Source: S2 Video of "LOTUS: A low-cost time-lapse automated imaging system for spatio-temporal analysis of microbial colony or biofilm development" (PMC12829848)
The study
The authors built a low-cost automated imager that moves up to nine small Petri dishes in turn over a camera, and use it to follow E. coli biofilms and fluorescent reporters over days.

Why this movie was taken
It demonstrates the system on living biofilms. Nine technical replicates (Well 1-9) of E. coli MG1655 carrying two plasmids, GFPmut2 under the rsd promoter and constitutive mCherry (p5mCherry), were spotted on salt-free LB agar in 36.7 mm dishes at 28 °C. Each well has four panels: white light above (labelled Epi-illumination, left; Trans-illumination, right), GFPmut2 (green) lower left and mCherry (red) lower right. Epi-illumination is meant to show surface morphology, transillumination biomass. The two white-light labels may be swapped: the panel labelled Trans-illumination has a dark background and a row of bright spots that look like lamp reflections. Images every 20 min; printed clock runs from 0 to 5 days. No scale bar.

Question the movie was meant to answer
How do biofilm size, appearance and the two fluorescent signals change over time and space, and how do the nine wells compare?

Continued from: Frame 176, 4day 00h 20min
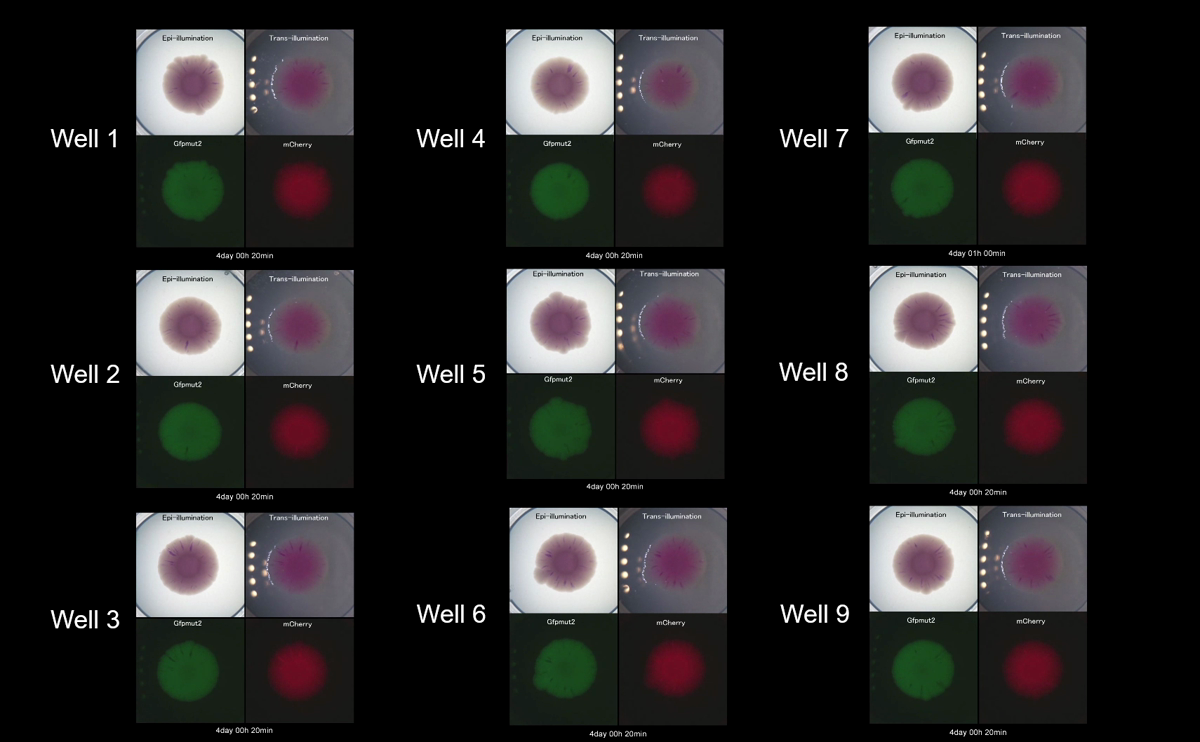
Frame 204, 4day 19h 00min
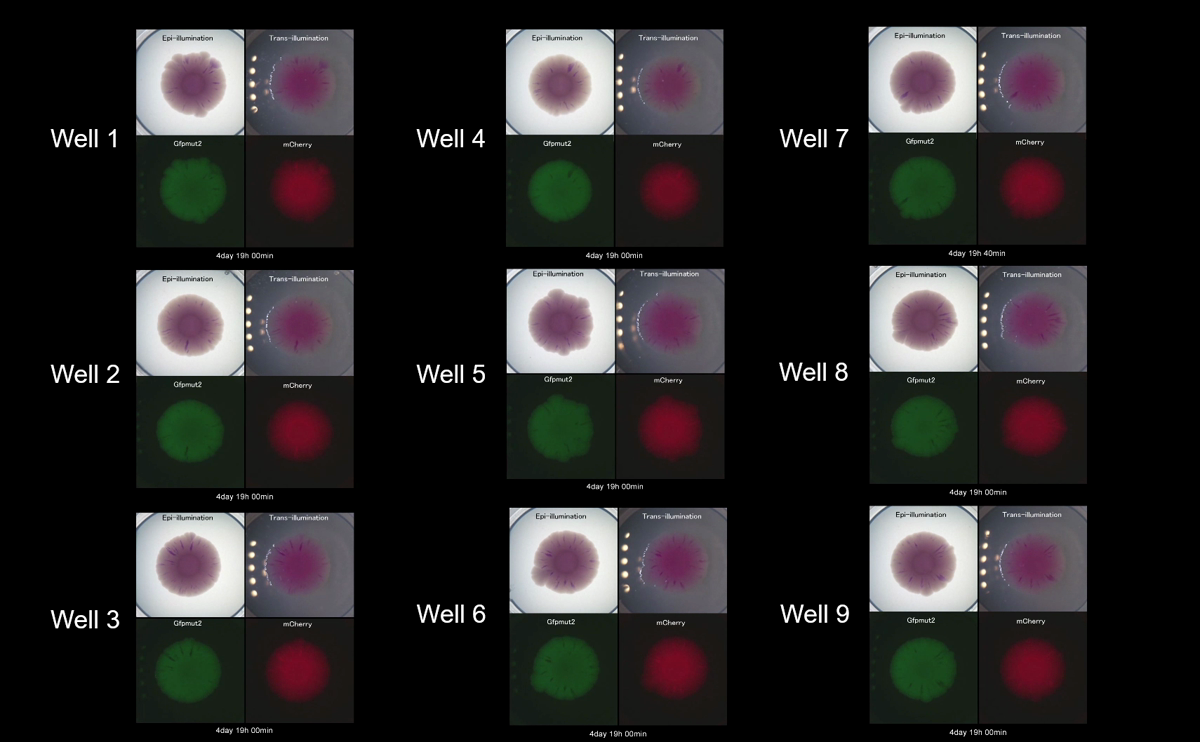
The macrocolonies are still expanding, but the slowdown continues: they widen by about 7% over 18 h 40 min, against about 10% in the last interval, in line with marginal cells running short of nutrients. The lobes of Wells 1, 5 and 6 persist while Wells 2 and 4 stay roundest.

In Well 1 one lobe now holds a purple fan that broadens toward the margin. Cells there carry less GFPmut2 and more mCherry than cells equally far from the edge elsewhere, and the contrast has grown during this interval. A wedge that widens outward and shares one reporter state is best explained as a clone founded at the front, where chance and growth differences are known to sort lineages into sectors [PMC10958774].

More radial streaks darken in every well. Many lengthen outward from a fixed inner end, others stop and are left behind by the margin. They share the fan's reporter pattern, so many are probably smaller clones, some of them overtaken by neighbours, although folding may still contribute.

In the old centre mCherry gains about a tenth while rsd-driven GFPmut2 loses about a tenth. mCherry also spreads outward and fills more of the lobes in Wells 5 and 6, as stable protein accumulates in maturing outer biomass.

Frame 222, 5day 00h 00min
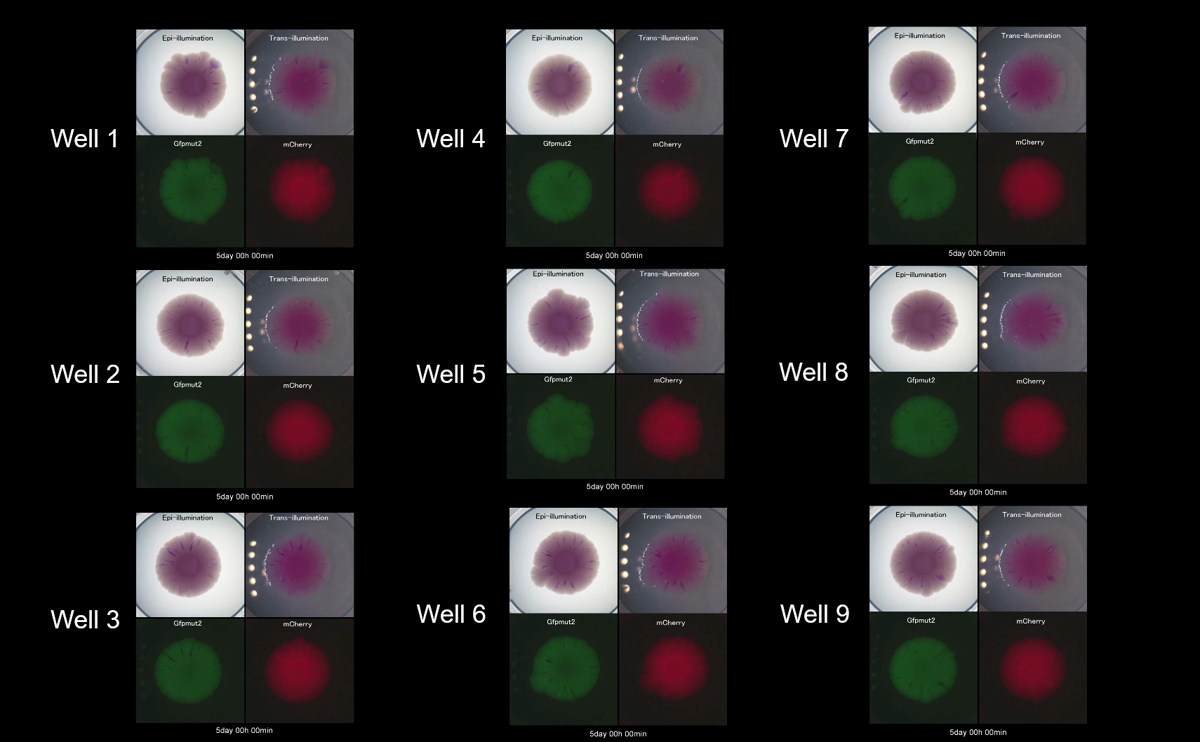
The macrocolonies are probably still creeping outward, but over these 5 h they widen by only 1-2%, close to the limit of resolution. The previous rate predicts about 2%, so nothing shows that growth has stopped. The lobes of Wells 1, 5 and 6, the radial streaks and Well 1's purple fan keep their positions, as expected if the older biomass is held in place while only marginal cells advance.

The reporters continue to part. mCherry gains about another 5% in the centre and spreads slightly farther in Well 4 and Well 5's lobes, while rsd-driven GFPmut2 dims further, by roughly a tenth, leaving a visibly darker centre. From its plateau near day 2 the central GFPmut2 has lost more than a quarter of its signal. Wells with the brightest mCherry tend to have the dimmest GFPmut2, and Well 4 shows the reverse.

In the companion movie, biofilms without the purple tint keep gaining GFP-channel signal for five days under repeated imaging, so routine light exposure is an unlikely cause, although their strain may differ. Absorption by mCherry, competition between the two plasmids or declining GFP could each explain the loss. The fading therefore gives no evidence of rsd induction as growth slows, but does not show that rsd became inactive. Over five days the replicates agree closely in the timing of growth and reporter appearance, but differ in lobes, streaks and sectors, where local events probably matter.

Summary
Each macrocolony grows from spotted E. coli whose descendants pile up and spread, fed from the agar below. From undetectable cells at 0 h, a full disc forms by about 7 h and thickens until 17 h 40 min, with a dense rim. By 1 day 12 h it has widened by another third, leaving that rim as an inner ring near the original spot edge. Expansion then slows, probably as marginal cells exhaust nearby nutrients, but by day 5 the diameter is roughly 1.7 times that at 1 day 12 h.

mCherry and rsd-driven GFPmut2 first rise together, from about 7 h. mCherry then climbs throughout, more than fourfold in the centre between 17 h 40 min and day 5, consistent with stable protein accumulating and maturing, and reaches young outer biomass late. Central GFPmut2 plateaus near day 2 and from about day 3 fades, losing more than a quarter by day 5. Strong rsd induction was not seen, though Rsd only about doubles between exponential and stationary phase [PMC3089606], and light absorption or oxygen-limited maturation could hide such a change. Dark radial streaks appear from about day 2 and margins become lobed by 2 days 11 h. Altered clones probably explain at least some streaks; folding may contribute.

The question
The movie answers this partly. It shows size and appearance clearly: clear agar at 0 h, a ringed disc at 1 day 12 h, then wider, lobed and streaked colonies at 4 days 0 h 20 min and 5 days. Between 1 day 12 h and 4 days, mCherry gains brightness while GFPmut2 mainly gains area; afterwards GFPmut2 declines as mCherry still rises. The nine wells agree closely in timing and size but diverge in detail: lobes dominate Wells 1, 5 and 6, Wells 2 and 4 stay roundest, Well 4 has dimmer, narrower mCherry and the best-kept GFPmut2, and streak number varies. Absolute sizes, rsd activity per cell and surface relief stay unresolved, given no scale bar, uncorrected thickness and apparently swapped white-light labels.

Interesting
1. Radial streaks are dark purple in white light, low in GFPmut2 and somewhat high in mCherry. Many lengthen outward from a fixed inner end as the margin advances, and in Well 1 a fan with the same reporter pattern broadens toward the margin, as a clonal sector would. Clones with altered plasmid content or expression are therefore my preferred cause, with high confidence for the fan and moderate for the streaks. Against loss of GFP at founding, streaks start about as bright in GFPmut2 as their neighbours. Plating streak and neighbouring cells for fluorescence and plasmid content, plus height profiling, would test this.

2. GFPmut2 fades as mCherry rises: over time in the colony centre, in streaks, and across wells. Absorption by mCherry, plasmid competition or falling GFP synthesis could be responsible; I am unsure which. In the companion movie, biofilms without the purple tint keep gaining GFP-channel signal, which argues against simple bleaching but may involve another strain. A GFP-only strain in the same run, and flow cytometry of dispersed centre cells, would separate these.

3. Lobes arise at different places in replicate wells and persist, as in Well 6 from a slight bulge near 1 day 16 h. Faster-spreading mutants or local agar wetness could explain them. Respotting lobe and non-lobe cells together, then sequencing any heritable variants, would test this.

4. mCherry lags behind GFPmut2 at the expanding edge for many hours. In well-aerated E. coli mCherry matures in about 70 min [PMC3796512], so normal maturation alone is unlikely to explain it; oxygen-limited maturation, weaker expression or poorer detection in thin biomass could. Swapping the promoters, and aerating edge cells with translation blocked, would help.

